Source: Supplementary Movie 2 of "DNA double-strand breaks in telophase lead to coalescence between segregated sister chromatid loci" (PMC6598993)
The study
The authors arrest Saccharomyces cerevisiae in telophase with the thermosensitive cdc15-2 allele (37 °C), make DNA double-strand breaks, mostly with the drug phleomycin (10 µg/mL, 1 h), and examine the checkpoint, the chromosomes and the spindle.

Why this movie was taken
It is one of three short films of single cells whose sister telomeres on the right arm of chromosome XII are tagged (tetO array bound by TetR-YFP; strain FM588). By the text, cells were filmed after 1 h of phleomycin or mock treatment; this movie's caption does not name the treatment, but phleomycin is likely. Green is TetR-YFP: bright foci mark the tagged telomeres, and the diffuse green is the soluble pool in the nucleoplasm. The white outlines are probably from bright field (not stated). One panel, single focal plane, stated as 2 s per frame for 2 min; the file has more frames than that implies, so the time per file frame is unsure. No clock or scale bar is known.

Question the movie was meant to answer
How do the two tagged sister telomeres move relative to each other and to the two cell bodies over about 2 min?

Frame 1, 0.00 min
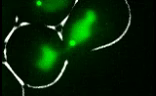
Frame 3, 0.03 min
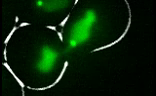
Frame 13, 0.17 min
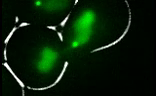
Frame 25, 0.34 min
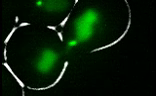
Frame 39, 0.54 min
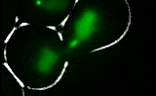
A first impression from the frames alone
The whole divided-looking nucleus may shorten end to end during the film. Seen: the far end of the telomere-bearing lobe lies clearly nearer the neck from about 0.9 min to the end than at the start, and from about 1.7 min the other lobe also sits slightly nearer the neck, while the outlines hold still. My notes treat reshaping as reversible, but this part does not reverse. Inference: the poles may be moving closer together, as spindle shortening or loss of outward pull would produce, and lasting telomere contact begins while the lobe is shortening. Bleaching shrinks apparent edges and a lobe can tilt, so this is uncertain.

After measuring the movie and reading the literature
Two-lobed nucleus looks shorter after one quick step
In one yeast cell stalled late in division and probably carrying broken DNA, the two-lobed nucleus became about 8% shorter in the image within roughly 10 seconds and stayed short, either because its ends moved together, as the source paper shows for spindle poles, or because one end tipped out of focus.

A budding yeast cell held in telophase keeps two nuclear lobes, one in each cell body, joined by a thin bridge and held apart by the spindle. The source paper argues that DNA breaks at this stage weaken the spindle, so that the poles, and then the sister chromosomes, come back together. The first reader suspected that the nucleus as a whole shortens in this film of tagged telomeres.

What could not be tested comes first. Neither poles nor microtubules are labelled here, one plane was filmed, and the treatment of this cell is not stated. So the cause is untested.

The shortening in the image is real. I outlined each lobe at a fixed fraction of its own brightness in every frame. Tip-to-tip length fell from 75 to about 68 pixels between file frames 53 and 65, roughly 10 seconds, and never returned; last versus first pictures differ by 7.4%. Bleaching, blur and noise cannot make this, and display clipping would be gradual. Outlines and the neighbouring nucleus do not move with it. It is one step in one cell, mostly of the telomere-bearing lobe; the later inward movement of the other lobe is partly a shift of the whole nucleus.

One measurement speaks against simple pole approach. During the step that lobe loses about a fifth of its outlined area and light, yet becomes neither wider nor brighter, while total light in a wider box changes little. A far tip slipping out of focus would do this. The upper edge does not broaden and the length never recovers, so I rank the two readings nearly equal: pole approach 45%, tipping 40%.

Other films: net shortening appears in 3 of 3 telomere films and 1 of 1 phleomycin histone film (4 to 7%), and not in the one mock histone film (0.1%). The mock film carries another label and is near saturation, Movie 1's lobe centres do not approach, and two of the films swing back by about 3 pixels. A lasting step this large is 1 of 4.

The last telomere merger coincides with the start of the drop, but a single focus is also seen early, with the nucleus long, and the order does not repeat in Movies 1 and 3. I claim no causal link.

The paper already reports pole approach, including a filmed cell going from 7.4 to 2.4 micrometres in 135 seconds, closer histone masses, shorter nucleoplasmic bridges, and the model. What is left as new is one abrupt step of outline length. Filming poles, tubulin and telomeres together in three dimensions would settle it.

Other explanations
Far tip of the telomere-bearing lobe tips or slides out of the focal plane: about 40%. For: single plane; loss of area and in-outline light at constant width, with total light in the wider box little changed, as expected if the tip's light spreads into haze; area later recovers. Against: no broadening of the upper edge at the step (5.0, 5.7, 5.2 px); length never returns. Lobe reshaping or volume passing to the other lobe with poles fixed: about 13%. For: major axis falls (43 to 35 px); other lobe's area rises slightly (378 to 406 px). Against: no widening, and the gain is far smaller than the loss. Bleaching, display clipping or drift: about 2%, tested and too small or too gradual. Cooling from 37 C during filming could contribute; stage temperature and treatment are not known for this movie, so untested.

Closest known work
PMC6598993 (source, opened): the same phenomenon, poles, centromeres and histone masses approaching after breaks in telophase, with Fig. 5c live over the same time span. It differs in tracking poles and loci rather than the nucleoplasm outline. What is left as new is only a sudden lasting step in outline length in one cell. PMC12604858 (opened, passages): cites anaphase regression and coalescence; no nuclear-length measurement in the passages read. PMC11253511 (opened, passages): Msc1, an envelope protein in late-mitosis repair, and the long thin bridge as a barrier; no length dynamics in the passages read. PMC2222239 and PMC10298490: search results only, not opened.

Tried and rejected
Bleaching, clipping, blur and noise simulations; outlines and neighbour as drift controls. My earlier reading that unchanged light argues against tilt was dropped after measuring light inside the outline. Centroid distance dropped as independent support because the telomere tail changes the mask. Movie 11 spindle tracking failed: 17-56 px jumps from a split mask. The automatic foci count misses doublets closer than about 4 px and gives occasional false pairs. A shared order of shortening then contact was not found in Movies 1 and 3.

